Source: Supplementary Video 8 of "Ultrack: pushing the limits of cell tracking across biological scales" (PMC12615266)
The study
The authors develop software that segments and tracks cells jointly, choosing among many candidate outlines by their consistency over time, and test it on 2D and 3D time-lapse recordings.

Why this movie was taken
It illustrates automated tracking on a multi-terabyte recording. A zebrafish embryo with fluorescently labelled nuclei was filmed on a DaXi light-sheet microscope (×20, 1.0 NA), about one 3D stack per minute. The recordings in this set last 8.6 to 13.2 h, usually from 1 or 2 somites to 27 somites; which embryo and which nuclear line (h2afva-mCherry or H2B-mNeonGreen) is not stated. The movie is edited, with title cards, a whole-embryo view and close-up panels described as 2D slices. The purple-to-yellow colours appear to show nuclear signal intensity (not stated). Thin pale lines appear to be the software's tracks. Small branching diagrams and printed labels (e.g. 'daughter cell 2') say which cell in the lineage each panel follows. No clock or scale bar is seen in the frames checked.

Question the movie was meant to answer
How do the automatically tracked nuclei move and behave over time, and do the tracks stay on them?

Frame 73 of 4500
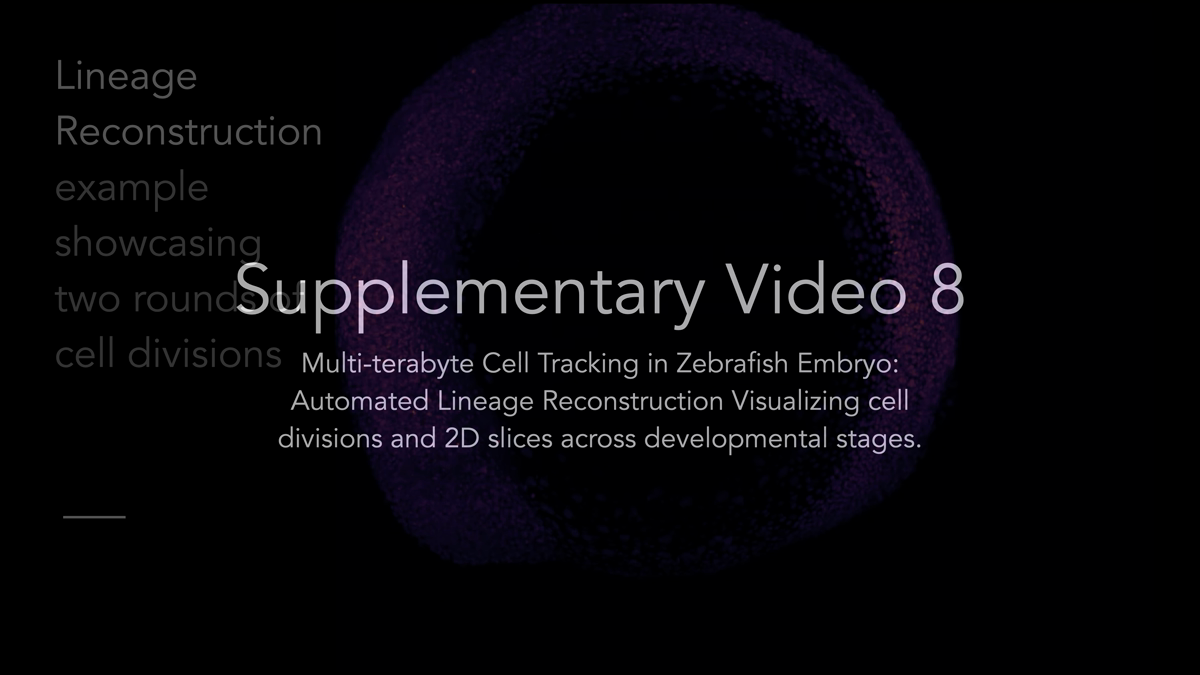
The zebrafish embryo is laying out its body axis around a large yolk, and its cells appear here only through their nuclei, marked by a fluorescent histone. Because the histone is built into chromatin, the label stays on the chromosomes through mitosis, so one nucleus can in principle be followed as it condenses, splits and passes the marker to two daughters. The nuclei form a dense, curved band around a dark interior, which fits an early-segmentation embryo whose axis still wraps around the yolk. The yolk is a nutrient store without nuclei in its interior, hence the dark centre. Sparser nuclei at the inner margin of the band probably belong to thin tissue spread over the yolk, such as the surface epithelium or the yolk syncytial layer, though the label alone cannot tell these apart.

In zebrafish at this stage, cells converge toward the midline, the axis lengthens, and mesoderm is cut into somites while many cells keep dividing. The movie will test whether single nuclei can be followed through that crowded movement, here across two rounds of division. No division or movement can be judged yet, and the overall dimness reflects the title fade rather than weak histone expression.

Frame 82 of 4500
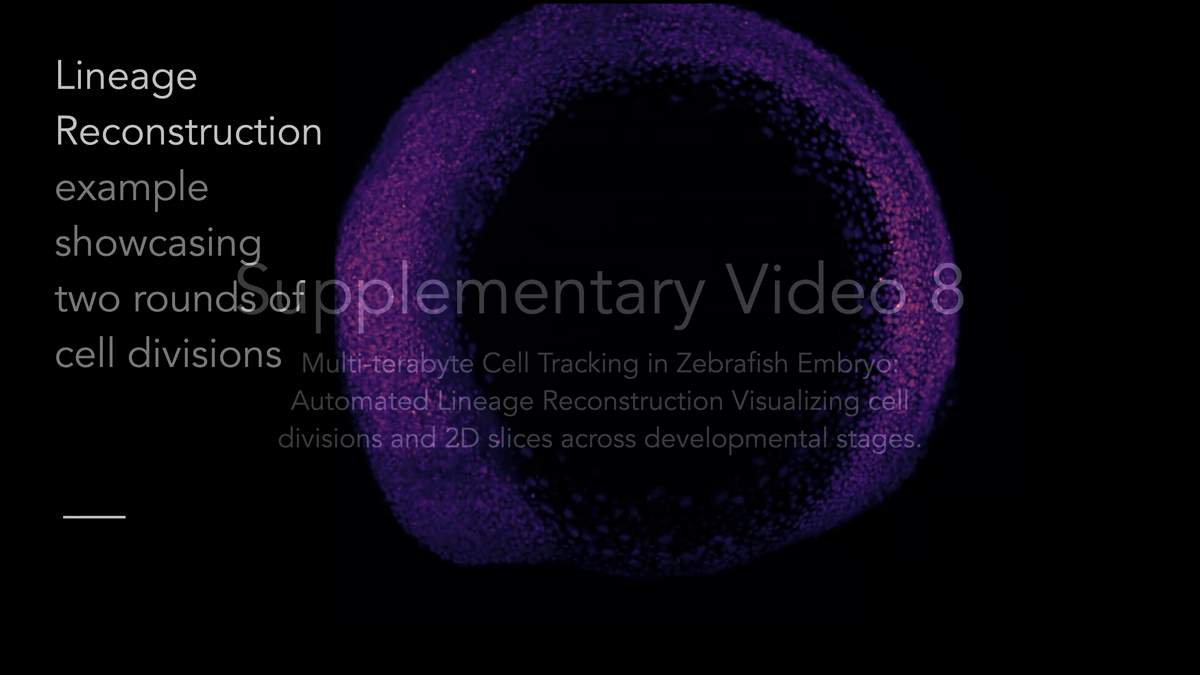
The embryo has not visibly changed: the whole band of nuclei brightens together in the same positions as the title fades, so this is not a rise in histone expression.

With the tissue clearer, its organisation is easier to read. Nuclei are packed tightly along the band, where the embryonic axis is being built, and thin out sharply toward the yolk. Between the band's two ends the nuclei are sparse and well separated, which fits head and tailbud lying at opposite ends of an axis that nearly encircles the yolk, with only thin covering tissue between them. One end is thick and blunt, but which end is the head cannot be settled from this view.

Scattered nuclei within the band stand out as small bright points. Some may be mitotic, since condensing chromosomes concentrate the labelled histone, but dying cells, uneven expression or overlapping nuclei could look the same. Only a point seen splitting into two would show division.

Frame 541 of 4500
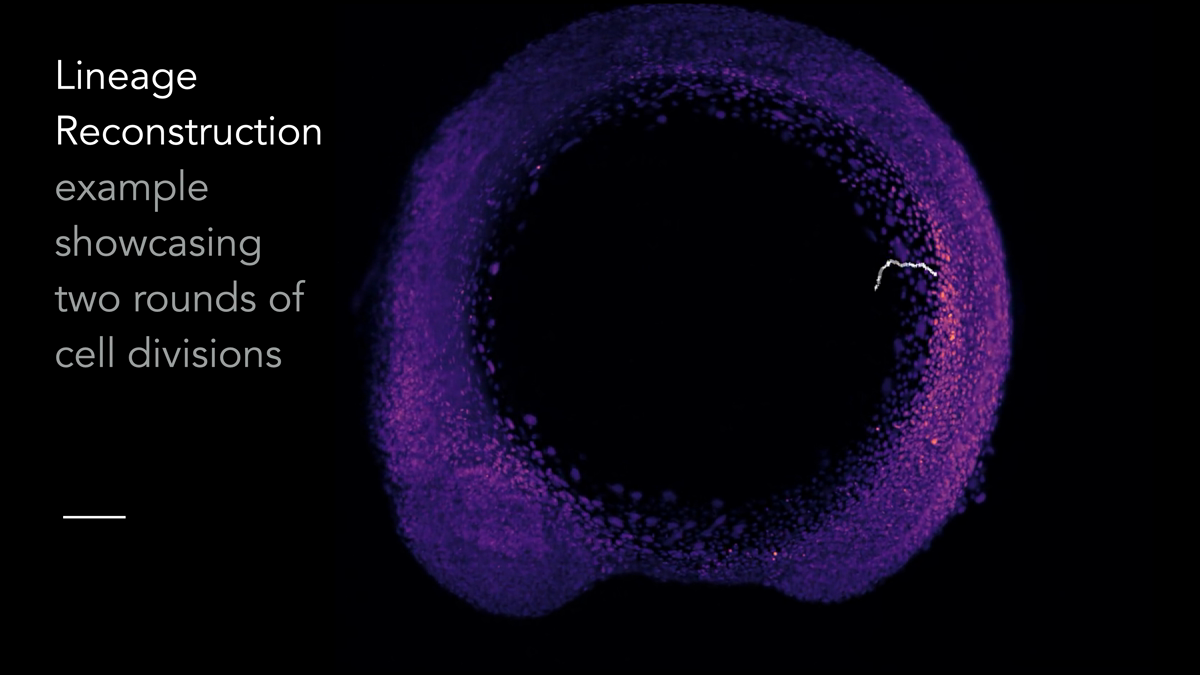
The embryo is building its axis outward from the yolk: the trunk tissue thickens, and both ends swell into rounded masses with a shallow notch between them. The larger, blunter end is now probably the head and the other the tailbud. Elongation and tissue rearrangement, with some proliferation, probably drive this, though the frames do not separate their contributions.

The tracked cell begins among sparse nuclei over the yolk, first moves along the trunk's flank, then turns toward the axis and reaches the inner margin of its brighter, crowded strip. Most of this is transport: the trunk beside the cell shifts the same way by about two-thirds of the cell's sideways path, and the opposite flank shifts with it. The remaining third closes a gap of a few nuclear widths between cell and strip, which fits dorsal convergence, in which lateral cells move toward the midline. The strip could be lateral or intermediate mesoderm, but nuclei alone cannot assign its fate. The track remains unbranched, so neither of the two divisions is visible yet.

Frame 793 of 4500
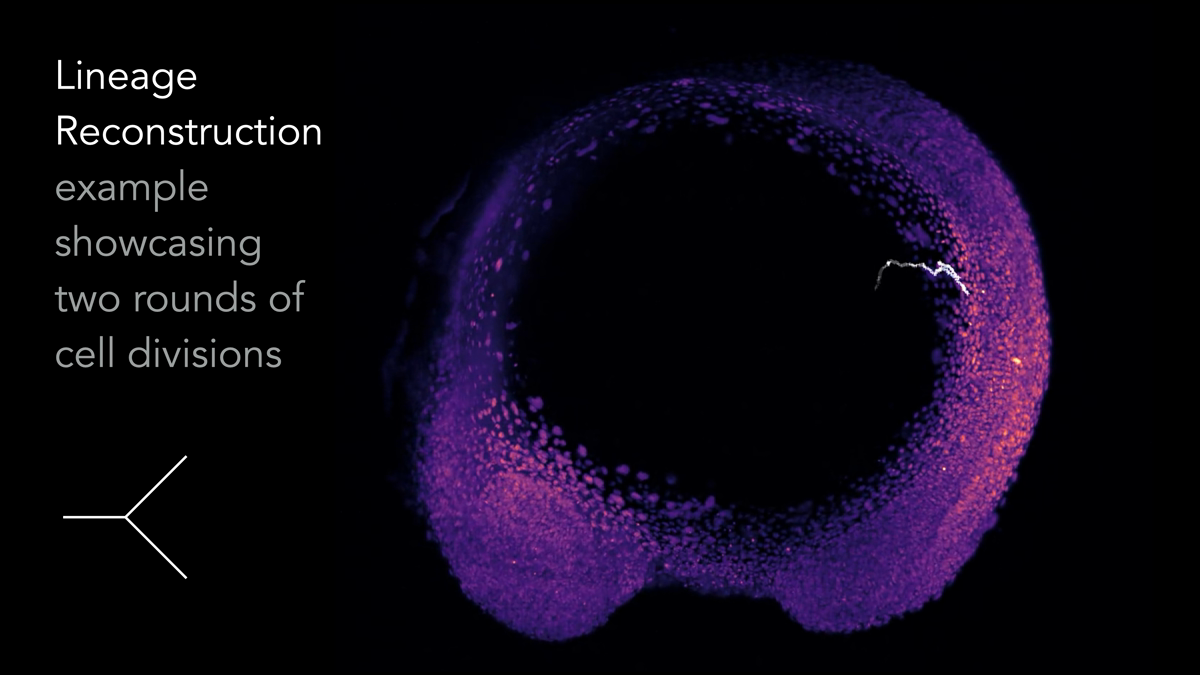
The tracked cell has divided for the first time, at the inner margin of the crowded trunk tissue: its track forks there and the lineage diagram gains a branch at about the same moment. The split of the chromosomes cannot be resolved at this scale, so the division rests on the tracking. The two daughters have barely dispersed. Their paths run close together, deeper into the trunk flank and slightly along it. The surrounding tissue shifts the same way, so much of this is probably shared transport rather than independent migration. The second round has not appeared yet.

The whole embryo has also shifted and probably rolled: nuclei thin out along the far side of the yolk while the opposite trunk flank broadens and brightens. That brightening could reflect histone accumulation, denser packing or the new viewing angle. An oval cluster of nuclei inside the larger rounded end resembles an optic primordium, which strengthens the head assignment.

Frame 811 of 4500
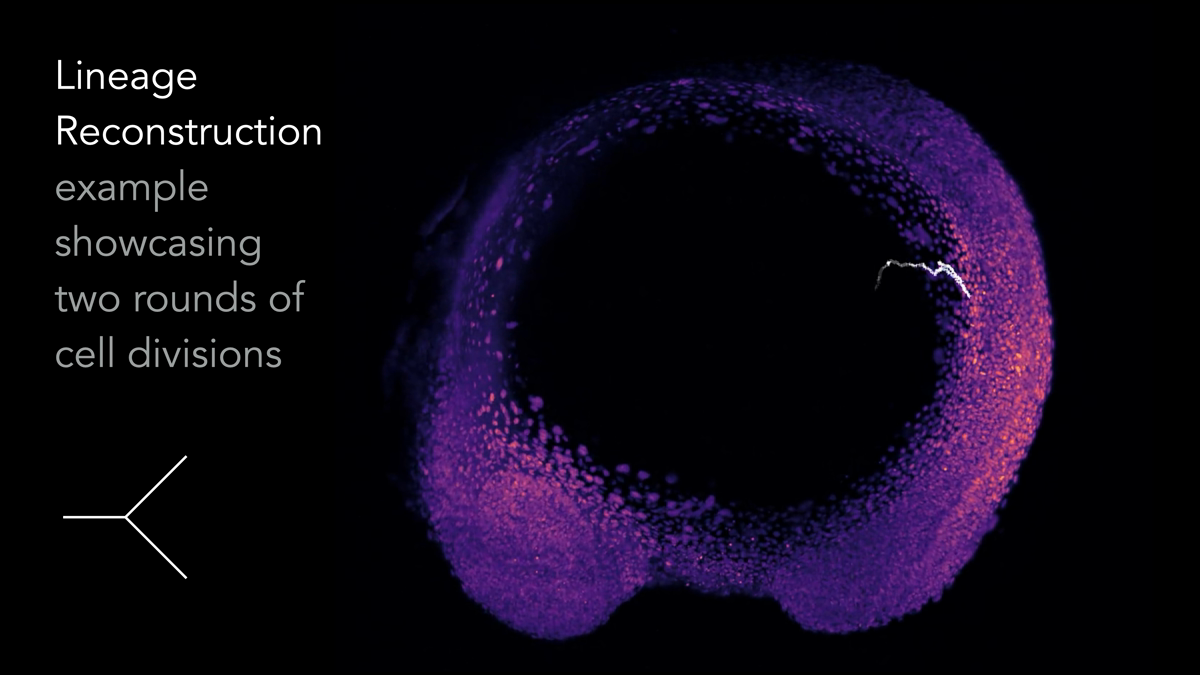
An unrelated cell deep in the trunk flank enters anaphase. Its chromatin is first a single, intensely labelled bar, larger than the nuclei around it, as expected of a metaphase plate seen edge-on. The bar thickens and then gives way to two masses on opposite sides of its former place, more than one nuclear width apart. Because one condensed parent is seen splitting across its long axis, this is mitosis rather than a dying nucleus. The unusually large plate suggests a large cell, perhaps in the surface epithelium.

The two tracked daughters are still travelling as a pair, just inside the dense flank. Their paths lengthen only slightly, staying close together and running along the flank, and neither forks again, so both are probably between divisions. The trunk's outer edge also bulges out very slightly, so tissue growth or drift may account for much of their small displacement.

The oval cluster in the head keeps its place and shape, as expected of an organised optic primordium. The tissue beside it brightens briefly and then returns, too fast for histone turnover, so brightness alone is a poor guide to expression here.

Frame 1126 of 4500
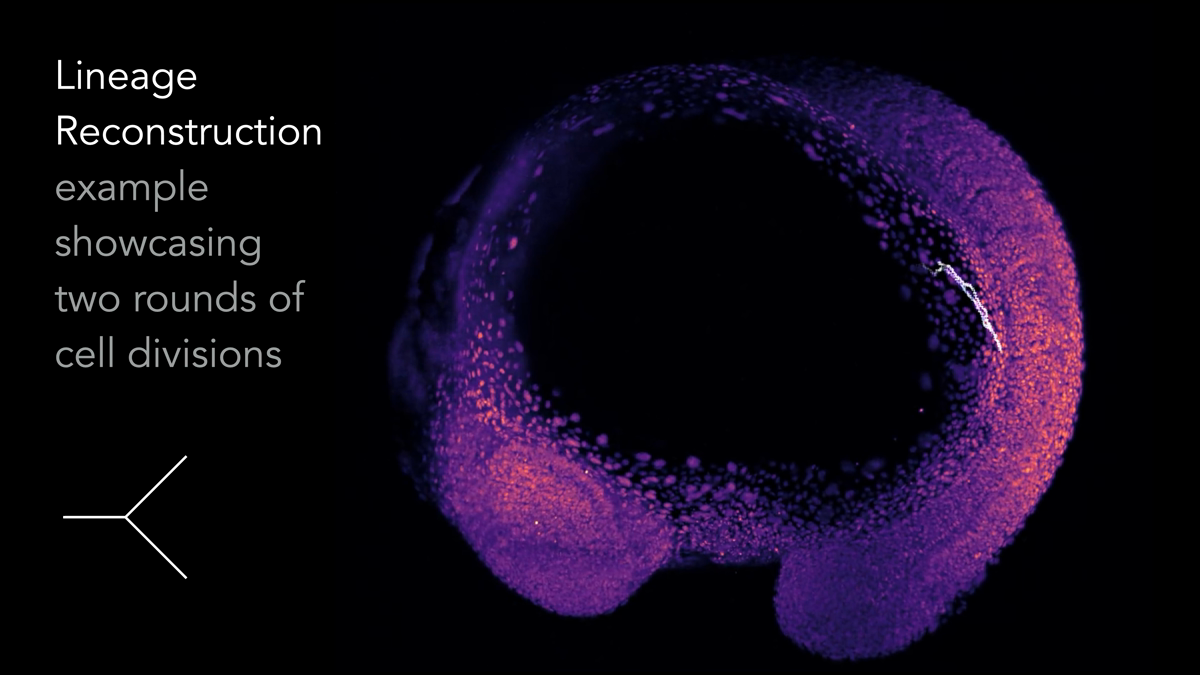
The embryo is segmenting its trunk and extending its tail. Curved transverse furrows become clear across the flank farther from the tailbud, which fits somite boundaries forming head to tail. Meanwhile the tailbud steadily rounds, projects farther and deepens the notch separating it from the head. Its growth probably combines cells feeding in from the tailbud with rearrangement along the axis. The oval cluster in the head is sharper, supporting an optic primordium.

The two daughters travel tailward along the inner margin of the trunk, close together and with no second fork. Their outward shift roughly matches the trunk's own, but they also advance along the flank, by transport within stretching tissue, active migration or both. A dense strip of nuclei beside them could be intermediate or lateral mesoderm, though their fate remains unknown.

Over the yolk, a few nuclei are conspicuously large, dim and well spaced. These are probably yolk syncytial nuclei, which in zebrafish become large and polyploid, or enlarged surface-epithelium nuclei.

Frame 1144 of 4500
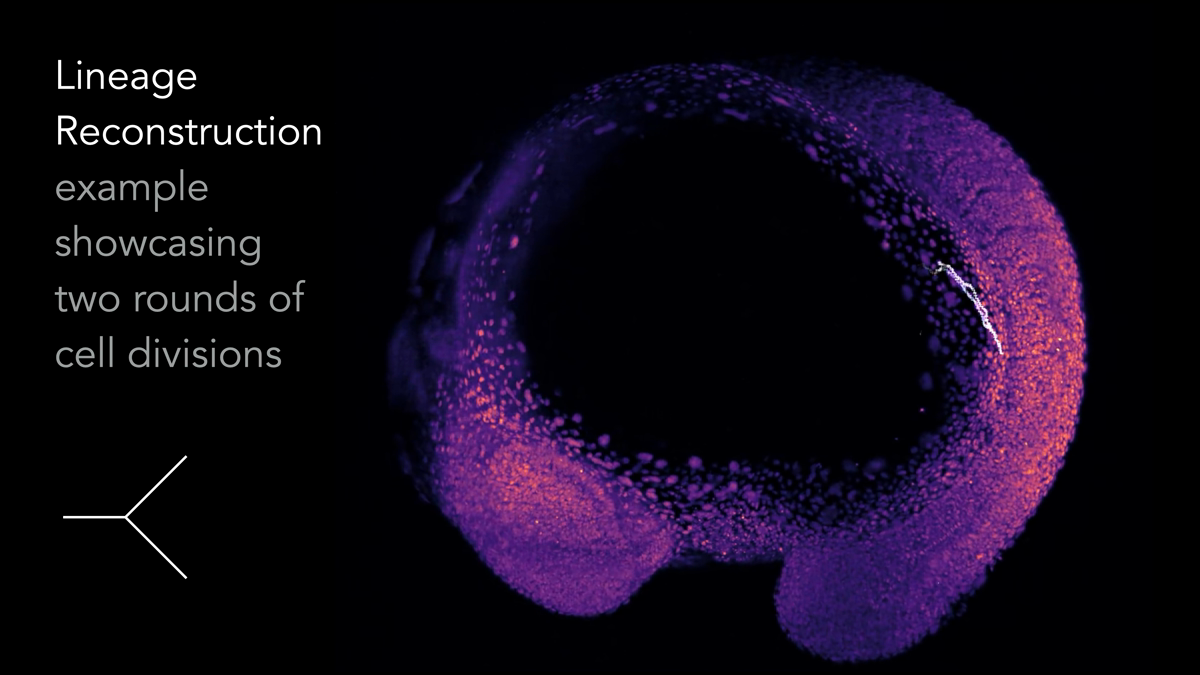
The embryo changes little over this short interval. The two daughters remain side by side at the inner margin of the trunk and advance only marginally tailward. Neither path forks and the lineage diagram gains no branch, so the second round of division has not occurred yet. The trunk's outer edge and tailbud tip also shift outward very slightly, consistent with continued slow axis growth, though a small drift of the embryo would look similar.

Near the outer edge of the trunk flank, an unrelated cell completes chromosome separation. Two small, intensely labelled spots stand on either side of the place where one bright bar lay just before, and they move farther apart until about two nuclear widths separate them, while the surrounding nuclei stay much the same. A bar splitting across its long axis into a diverging pair is what sister chromatids do in anaphase, because condensed chromosomes concentrate the labelled histone. Fragments of a dying nucleus are therefore much less likely. Cells outside the tracked lineage are thus still dividing in the flank.

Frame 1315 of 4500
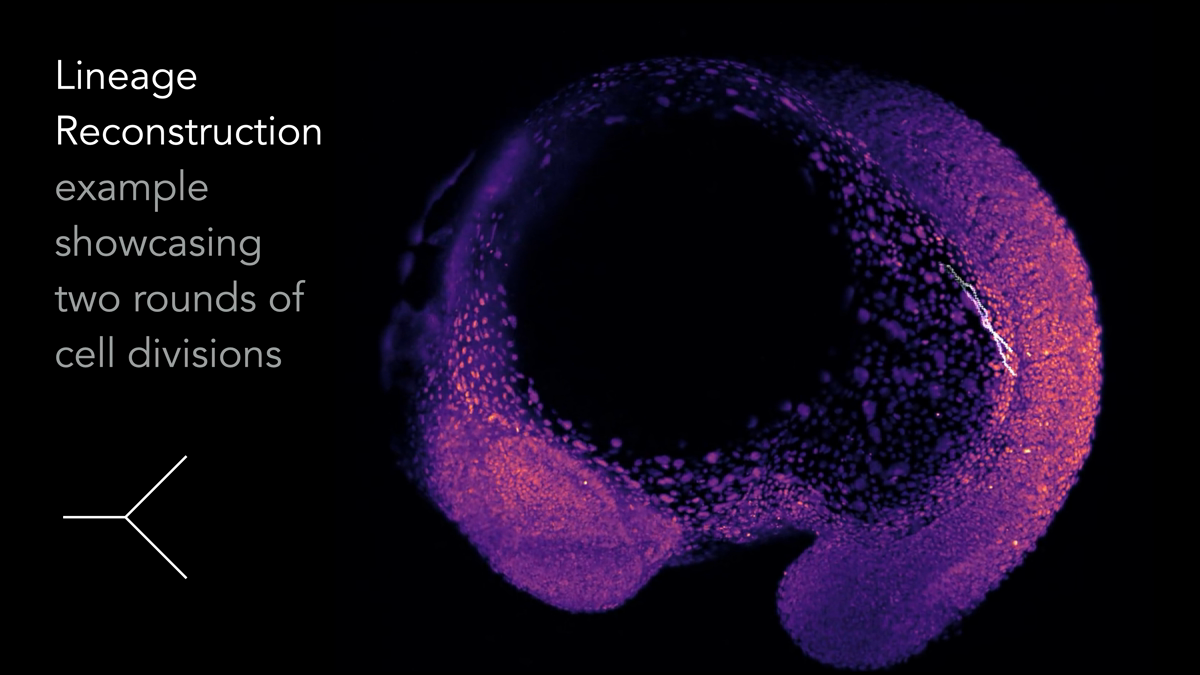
The posterior embryo is being remodelled around the yolk as the tail grows. The tailbud projects a little farther, its notch with the head narrows and deepens, and the dark yolk becomes rounder as nuclei gradually appear over its tailward part. These nuclei emerge dimly and brighten nearly in place over a broad area, so they were probably already there and came into the imaged depth, rather than arising by a burst of division or migration. In zebrafish, the posterior yolk constricts into a yolk extension during mid-segmentation, which could cause this, but a slow roll of the embryo could too. Large, dim nuclei among many smaller ones suggest overlapping layers, probably yolk syncytium beneath surface cells.

The two daughters begin to separate modestly: one leads tailward while the other lags nearer the trunk. Unequal stretching of their neighbourhood or neighbour exchange could explain this. The lineage diagram gains no branch, so the new split between the path tips is sister separation, not the second division.

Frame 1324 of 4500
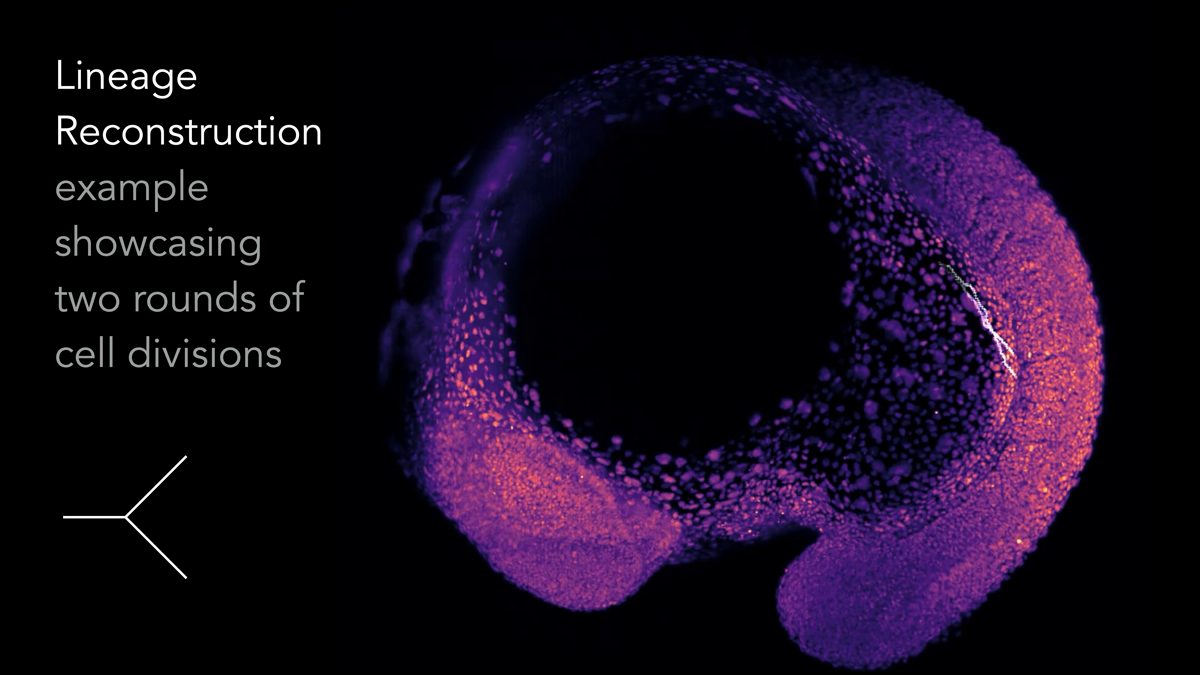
The embryo barely changes over this short interval. The two daughters stay modestly separated beside the trunk, one still ahead of the other toward the tail. Their paths barely lengthen and the lineage diagram gains no branch, so the second division has not occurred yet.

The nuclei in view change partly because a slightly different depth is being imaged: the fine pattern across the whole flank alters in one step while the tissue hardly moves. One elongated, intensely labelled spot beside a furrow in the trunk flank dims at that same step. It therefore probably moved in depth relative to the view, rather than separating or decondensing its chromosomes. Other compact spots, over the yolk and at the trunk's outer edge, persist through the step, so they could be slow mitoses or condensed, dying nuclei. Tiny bright specks, smaller than most nuclei, are also more evident in the tissue between head and tailbud. They may be fragments of dying cells, but nothing is seen breaking up.

Large, dim nuclei at the yolk's edge become clearer without travelling there, which again favours a change in imaged depth over migration.

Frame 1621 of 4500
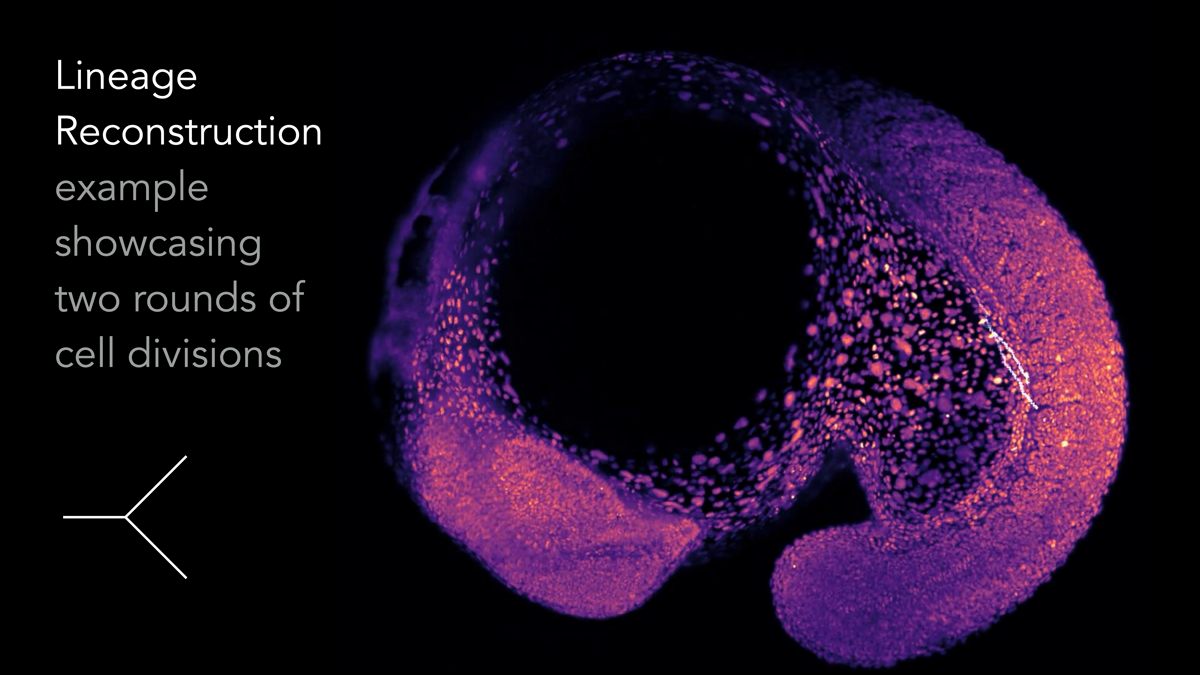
The embryo is freeing its tail from the yolk. The tailbud lengthens into a narrower, finger-like tail curling toward the head, while the notch cuts steadily deeper and leaves a narrowed neck beside the rounder yolk ball. Because the outline itself indents, real yolk constriction, probably the start of the yolk extension, now looks more likely than a roll alone. Nuclei over this region brighten gradually, large and small alike and nearly in place, so better exposure to the imaged depth or histone accumulation fits better than new cells arriving.

In the flank, transverse furrows sharpen nearer the tail, consistent with continuing somite formation. An intensely labelled spot brightens again beside the same furrow where one had dimmed, so it is probably the same nucleus. It changes outline but stays single throughout, moving with its neighbours. Such persistence without splitting argues against mitosis for it and for similar spots nearby, and favours condensed, dying nuclei or unusually bright cells.

The two daughters move tailward and outward largely with the trunk, still modestly separated. Neither branches again, so the second division has not occurred yet.

